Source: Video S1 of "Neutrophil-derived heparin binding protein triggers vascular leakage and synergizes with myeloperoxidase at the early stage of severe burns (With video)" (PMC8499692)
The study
The authors ask how plasma comes to leave blood vessels early after severe burns and what part proteins released by neutrophils might play. They image vessels in living, anaesthetised mice by confocal microscopy, comparing sham-treated mice, burned mice and mice injected with candidate proteins.

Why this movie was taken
It is the first of the live vessel recordings and shows the basic view of blood flow. The caption names no burn or injected test protein. The mice in the study are male C57BL/6, 6–8 weeks old. A flap of abdominal skin is freed, gently pulled aside and viewed on a Zeiss LSM 900. Red is Texas Red dextran (70,000 MW, 25 µg/g), injected through the tail vein as a plasma tracer. The grey channel is not explained. Single panel; the movie represents a 30-minute shot, with no clock seen in the first and last frames. Scale bar 50 µm.

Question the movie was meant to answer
How does the plasma tracer appear in and around the vessels, and does its distribution change during the recording?

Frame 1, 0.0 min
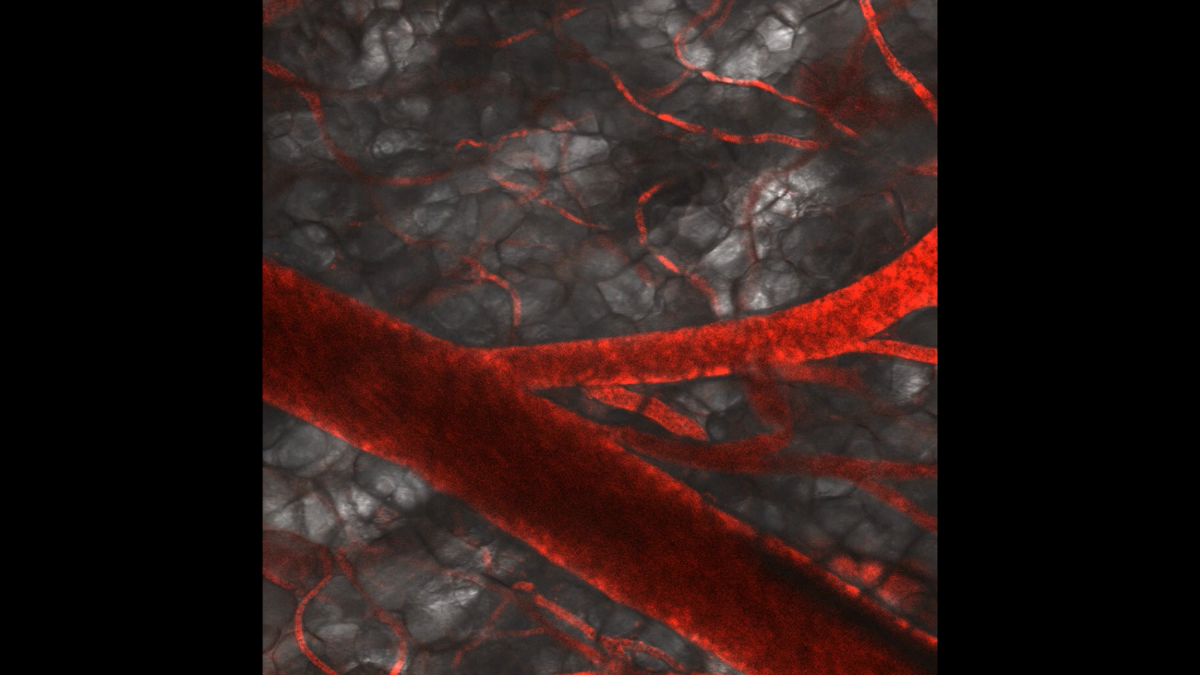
The tissue is the vascular bed on the underside of the abdominal skin, where a large vessel, its branches and a capillary net supply what look like fat cells, the rounded-to-polygonal, tightly packed cells in the unlabelled channel. Blood is plasma crowded with red cells, and the endothelium normally lets water and small solutes cross while largely holding back proteins. Texas Red dextran of 70 kDa tests that barrier: it weighs about as much as albumin but is bulkier in solution, with a radius near 6.5 against 3.5 nm (PMC4368817), so it reports large openings better than a slight extra loss of albumin.

At the start the barrier looks largely intact. The tracer fills the lumens, the walls of the main vessels are sharply bounded, and most spaces between fat cells stay dark. Red cells exclude dextran, which explains the dark mottling in the large side branch. Bright and dim stretches in the capillaries could be plasma gaps between cells, or vessels dipping in and out of the imaged layer. The widest vessel, about 120 µm across, is probably a venule or small vein; its bright margin fades inward over 10–20 µm, far wider than the roughly 2 µm cell-free layer measured in arterioles (PMC5864934), so absorption and scattering by packed red cells probably dim its core. Hazy patches, including those beside this vessel, could be out-of-focus vessels or slight early leak; one frame shows neither flow direction nor leak rate.

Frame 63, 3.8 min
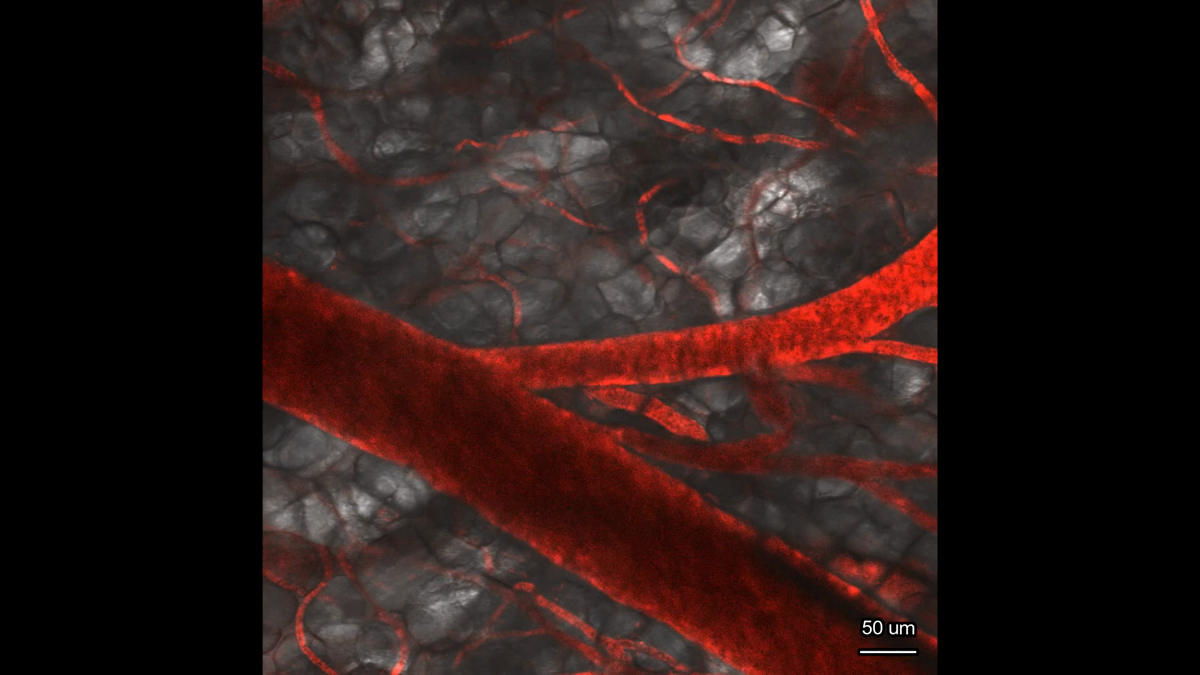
Blood keeps flowing in the main vessels and the endothelium still retains the tracer: over nearly four minutes, dextran stays within sharply bounded lumens and the spaces between fat cells gain no clear signal. The hazy patches beside the wide vessel and among the upper capillaries neither spread nor brighten, which favours out-of-focus vessels over rapid leak, although slow leak could still be missed.

Red cells are replaced at very different rates. The dark mottling in the large side branch is wholly rearranged within 18 seconds, and the crosswise bands there now are probably moving cells distorted by line scanning; its speed and direction cannot be read. The narrow vessel that meets this branch keeps almost the same speckle from one scan to the next, and the pattern creeps away from the junction by only 1–2 µm per minute. Its blood is nearly stagnant, probably because little pressure drives flow along it. The dark gap in the short vessel at the fork stays fixed, so it is probably an overlying structure, not a passing cell. Main vessel calibres are steady, giving no sign of constriction or dilation.

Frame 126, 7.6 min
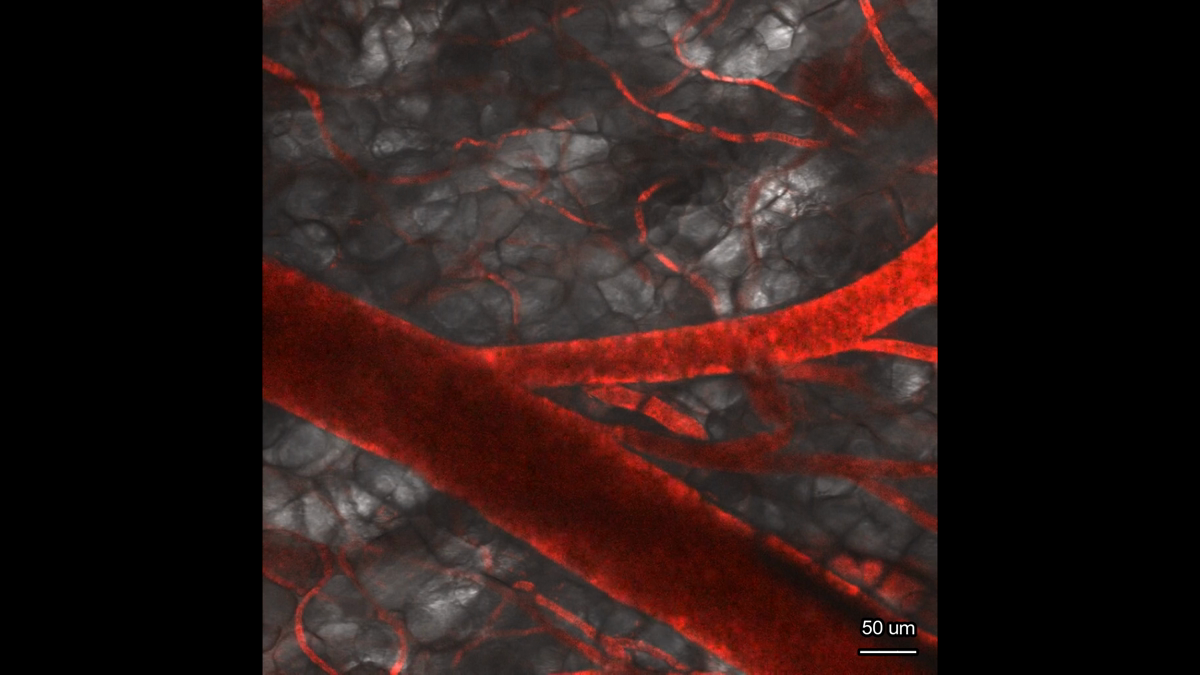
The endothelium keeps holding the 70 kDa dextran in the blood. By 7.6 minutes the borders between fat cells are as dark as before, the main vessel walls are still sharply bounded, and the haze among the upper capillaries and beside the wide vessel has not spread. A fast leak through opened junctions should by now have outlined the fat cells nearest these vessels, so the result strengthens the case for an intact barrier, though slow leak remains possible. Lumens also remain well filled with tracer, as expected for a dextran too large to be cleared quickly by the kidney.

Flow continues in the large side branch, where red cells and plasma gaps form a new pattern without the earlier crosswise bands. The narrow vessel beside it is changing slowly: its red-cell shadows are thinning next to the junction while those farther out creep on away from it. Cell-poor plasma from the branch's margin is probably being drawn in, since a side vessel taking very little flow takes mostly the plasma near the wall. A few capillaries brighten or dim slightly, probably from small focus shifts, and vessel calibres stay steady.

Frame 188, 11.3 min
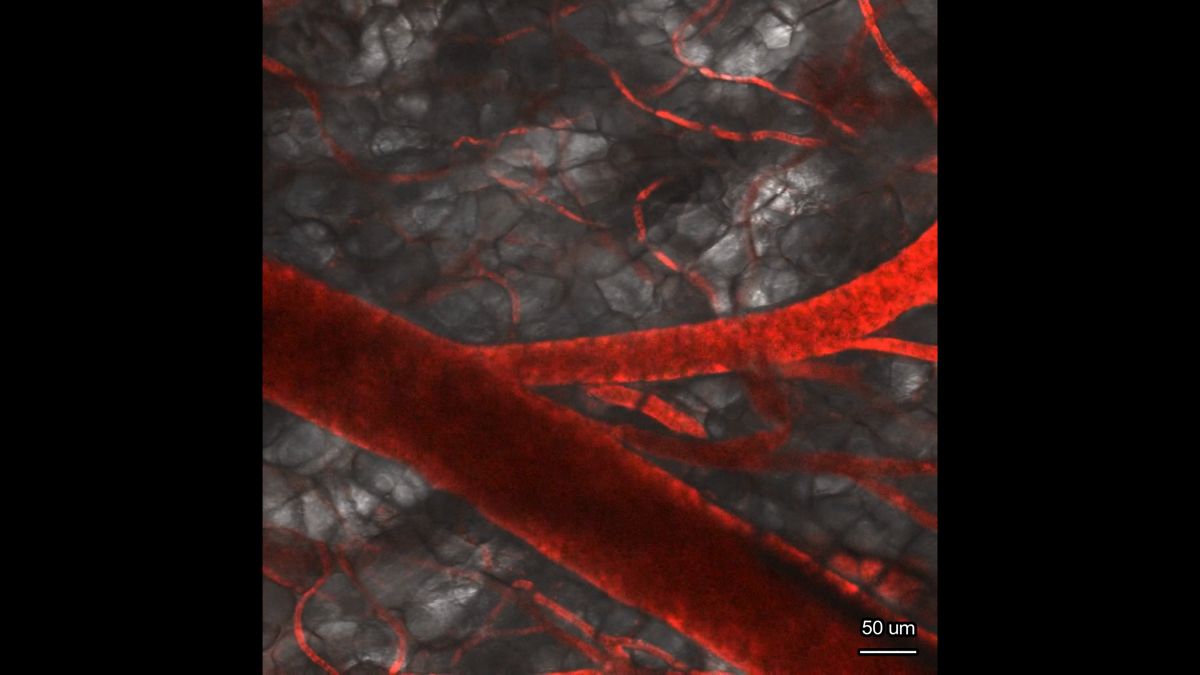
The endothelium still retains the dextran at 11.3 minutes. The spaces between fat cells remain dark right up to the walls of the wide vessel and its branch, and the old hazy patches have neither grown nor brightened. Vessel calibres also hold steady, so neither the anaesthetised preparation nor repeated scanning has yet provoked obvious leak or constriction.

Blood cells keep moving through the large branch, where the mottling differs in every scan with no lasting trend in packing. In the nearly stagnant narrow vessel, by contrast, a stretch of some 20 µm beside the junction is now almost clear of red-cell shadows and brighter with tracer, while dark specks persist farther out. The clearing front moves outward at roughly 2 µm per minute, which fits plasma slowly displacing the column of cells. The dark strip inside the wide vessel's wall stays put like the gap in the short vessel at the fork. Overlying tissue probably shades the strip, because a stuck cell or clot would be less likely to form such a long, unchanging band. The capillary at the upper left is a little dimmer than at the start, without a halo of escaped tracer, as a small focus shift would cause.

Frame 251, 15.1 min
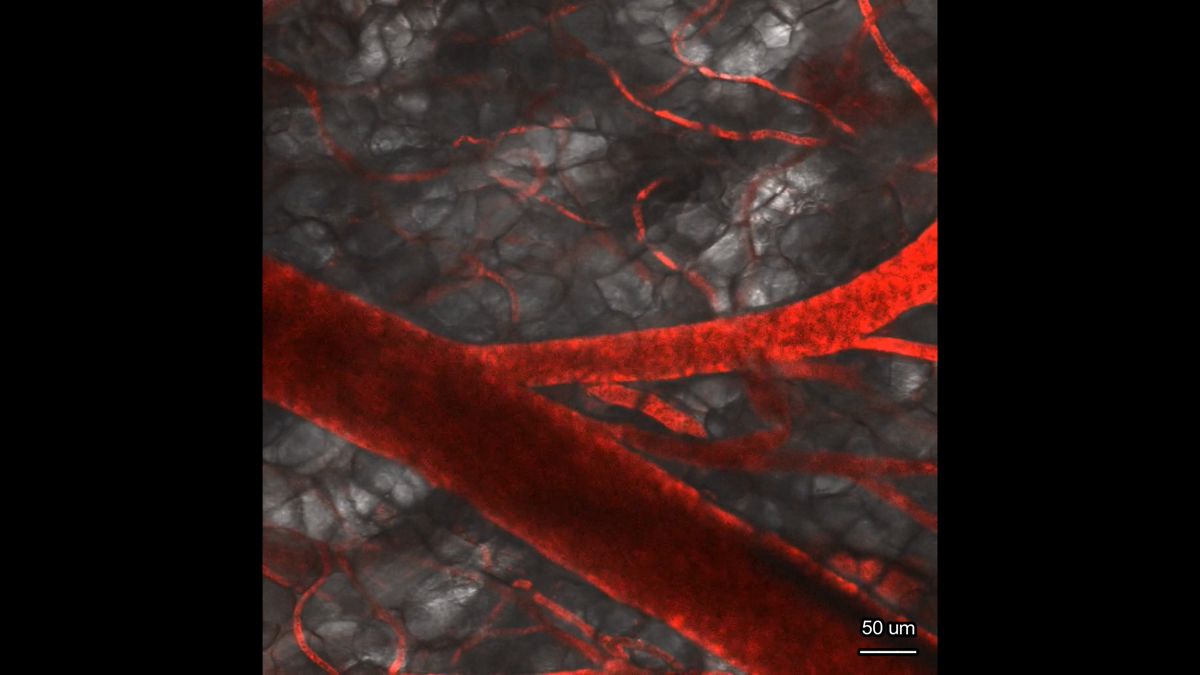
Halfway through the recording, the endothelium still keeps the 70 kDa dextran in the blood. The borders between fat cells next to the wide vessel, its branch and the fork remain dark, and the haze among the upper capillaries has not spread. Continued bright filling of the lumens argues against substantial tracer loss, although brightness alone cannot exclude a small leak.

Blood is also moving through the short vessel at the fork: its small dark specks, probably red cells, rearrange while the dark gap stays fixed. A plug would probably hold up those cells, so this strengthens the case for a structure crossing over the vessel. Red cells form a sharper, speckled pattern in the large branch, but that pattern varies from moment to moment and shows no trend in flow. In the narrow joining vessel the clear, tracer-bright stretch has lengthened away from the junction, and a cluster of red-cell shadows beyond it holds nearly the same form from scan to scan, so flow there remains almost nil. The wide vessel keeps its bright margin and dim core, and its calibre is unchanged. The upper-left capillary brightens along one stretch, probably a small focus shift.

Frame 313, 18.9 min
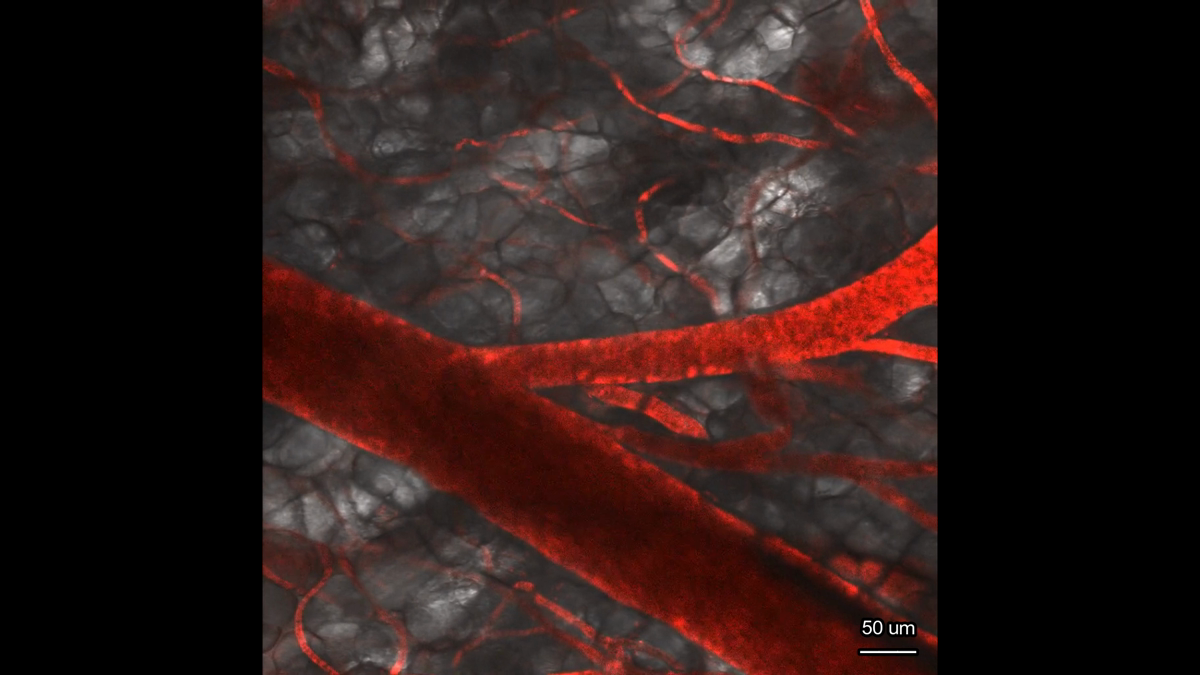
The endothelium still keeps the 70 kDa dextran in the blood at 18.9 minutes: the fat-cell borders beside the wide vessel, its branch and the looping vessel below the branch gain no lasting signal. The haze among the upper capillaries has not spread. The faint strand running through it has kept the same place and shape since the start, which favours out-of-focus vessels over leaked plasma.

Red cells keep passing through the large branch, where fine mottling changes throughout and a scalloped, banded pattern returns near the fork, so the banding is intermittent rather than a lasting change in flow. A dimmer band stays where the looping vessel meets the branch. That vessel probably crosses in front, its red cells absorbing and scattering light, so the band need not mean less plasma in the branch. In the narrow joining vessel, only the end farthest from the junction still carries clear red-cell shadows; the rest is uniformly bright, so plasma has replaced most of the cells in view. Calibres remain steady.

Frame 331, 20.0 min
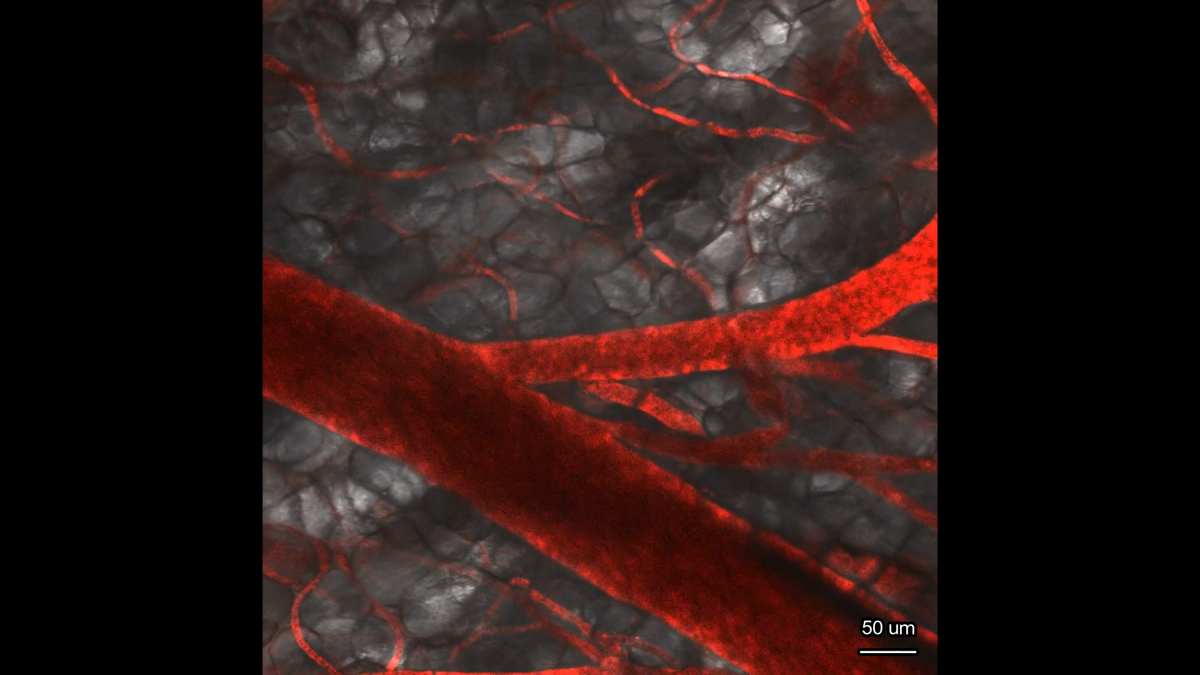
The endothelium still retains the 70 kDa dextran at 20 minutes: the fat-cell borders along the branch, fork and wide vessel gain no tracer, and the upper haze does not spread. The whole bed slides a few micrometres together, fat cells and vessels alike, bringing another vessel into view at the edge of the imaged field. Breathing or slow settling of the stretched flap probably causes this; it is not vessel growth or dilation, and calibres hold.

Red cells keep rearranging in the large branch, while the dim band at the crossing vessel moves with the tissue, as a fixed overlying structure should.

One capillary above the branch behaves differently: its short bright segment has kept its place in the tissue since the start, and bright and dim stretches of neighbouring capillaries have stayed put too. Passing plasma gaps would not do that, so these are more likely stretches lying in best focus, although a stalled plasma column is possible where flow is as slow as in the narrow joining vessel. The upper-left capillary brightens as the bed slides, again fitting a focus shift.

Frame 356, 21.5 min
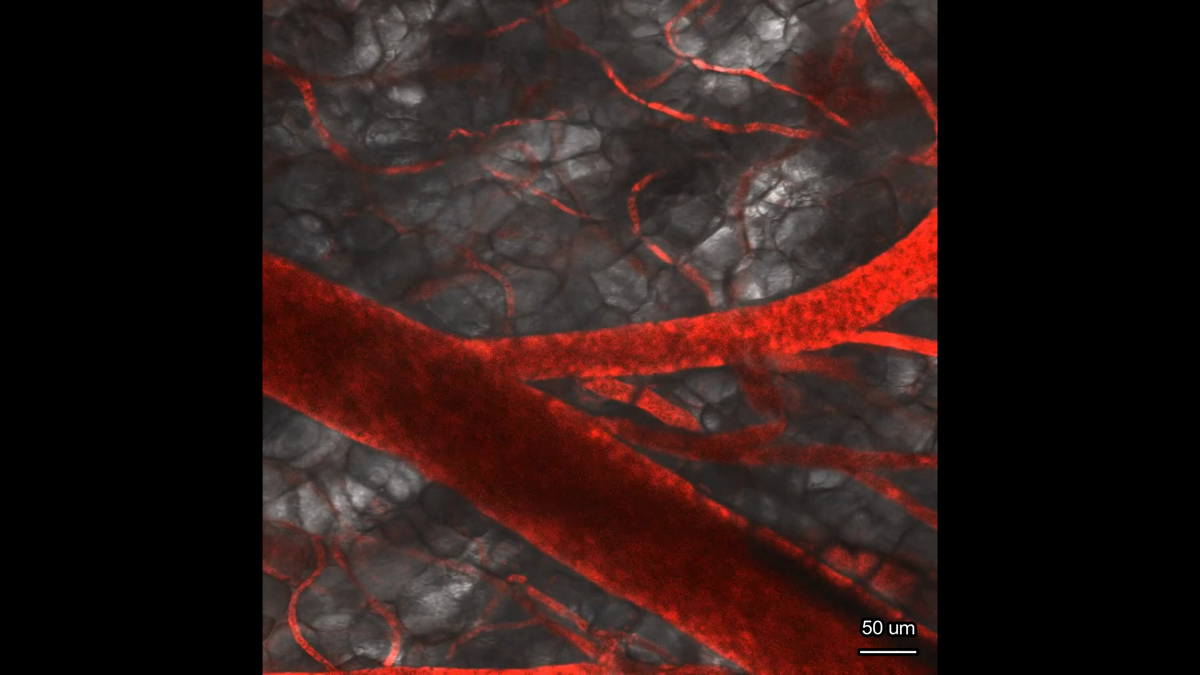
The endothelium continues to hold the 70 kDa dextran in the blood at 21.5 minutes: the fat-cell borders beside the branch, fork and wide vessel stay dark, and the upper haze has not spread. The vascular bed and fat cells drift together by several micrometres more, which probably reflects movement of the mounted flap, and main vessel calibres hold.

Red cells and plasma gaps rearrange in the large branch throughout the interval, so it remains perfused. The banding near the fork fades, and the dim band beneath the crossing vessel becomes weaker. A slight change in depth could explain the weaker band if that vessel shades the branch, so it need not mean a change in flow.

The capillary above the branch still carries its bright segment at the same place relative to the fat cells. A passing plasma gap is now less likely still, but a stretch in best focus and a stalled plasma column remain hard to separate.

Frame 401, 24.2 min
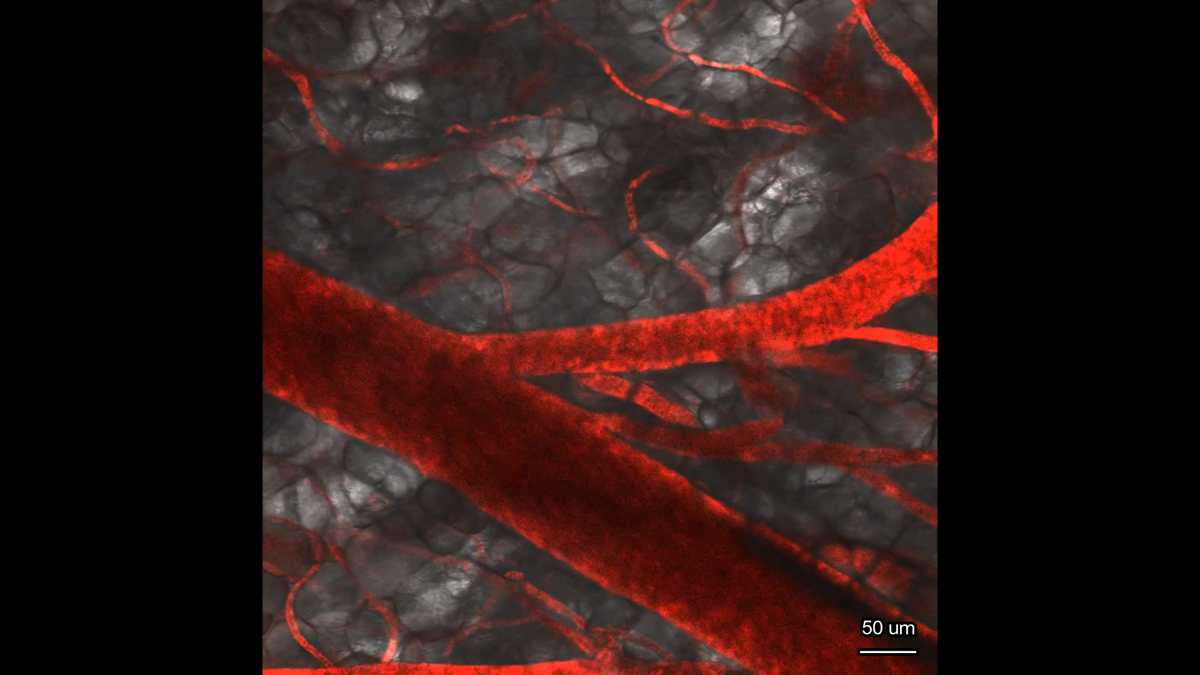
The endothelium still retains the 70 kDa dextran at 24.2 minutes: the fat-cell borders beside the wide vessel, its branch and the fork stay dark. The strand in the upper haze sharpens into a mottled vessel, and a curved capillary among the fat cells above the branch becomes clearer; both have defined outlines and no spreading halo. With the whole bed shifting a few micrometres again, they have probably moved into focus rather than newly opened or leaked.

Red cells continue to rearrange in the large branch, and main calibres hold. In the short vessel at the fork flow is slow enough to follow: the speckle creeps toward the fork, past the fixed gap, by about 3 µm between scans, or 9 µm per minute. The narrow vessel joining the branch is now bright almost throughout, partly because its signal reaches the display limit, with a few shadows left far from the junction. The branch is brighter along both walls than in its core, as it has been from the start, so the bright strip beyond this junction is no sign of a separate stream.

The bright capillary segment above the branch persists, so best focus and stalled plasma both remain possible.

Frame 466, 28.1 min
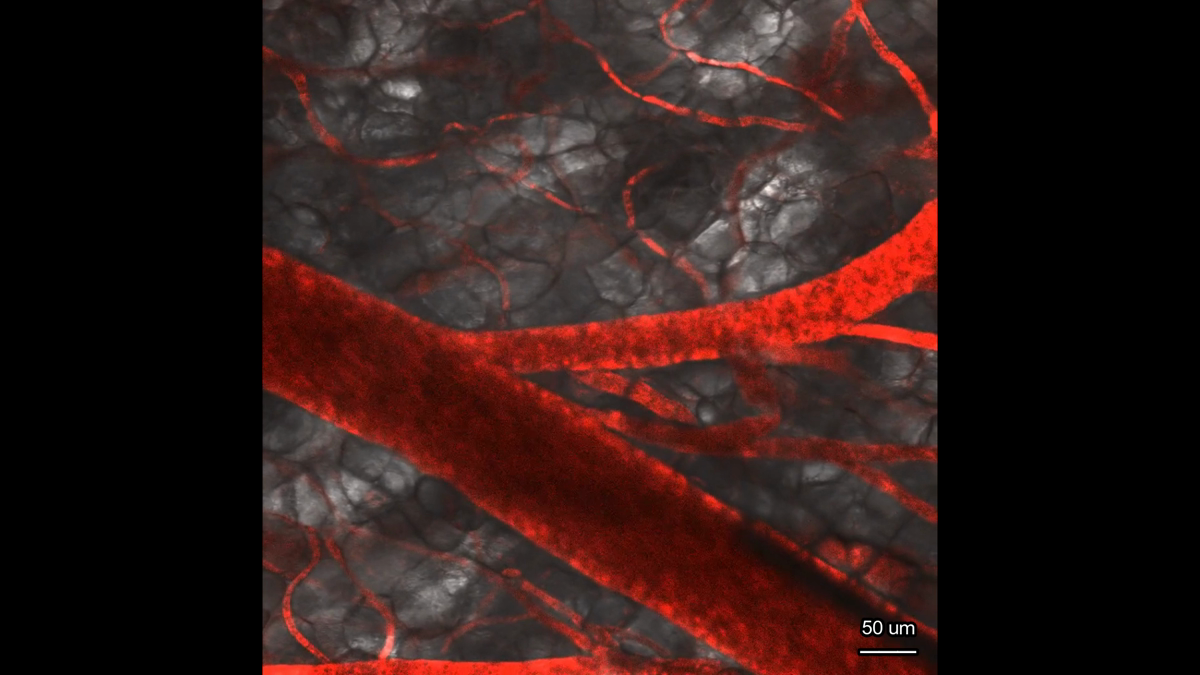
The endothelium still retains the 70 kDa dextran at 28.1 minutes: the fat-cell borders beside the wide vessel, its branch and the fork stay dark, and main calibres hold. The mottled vessel within the upper-right haze stays sharp as the bed shifts a few micrometres again, with no spread of the haze around it, while the curved capillary that sharpened earlier partly fades without leaving a halo. Both fit vessels moving through focus, not leak or altered perfusion.

Red cells still rearrange completely between scans in the large branch, and the wide vessel's margin looks more beaded, a pattern that has varied before. Flow in the short vessel at the fork still creeps toward the fork at several micrometres per minute. The narrow joining vessel stays bright, and its last shadows drift farther from the junction. Because what motion it has is directed away from the branch, it is not visibly feeding the branch, and it gives no clue to which way the fast blood in the branch runs.

The bright capillary segment above the branch also persists, its cause unresolved.

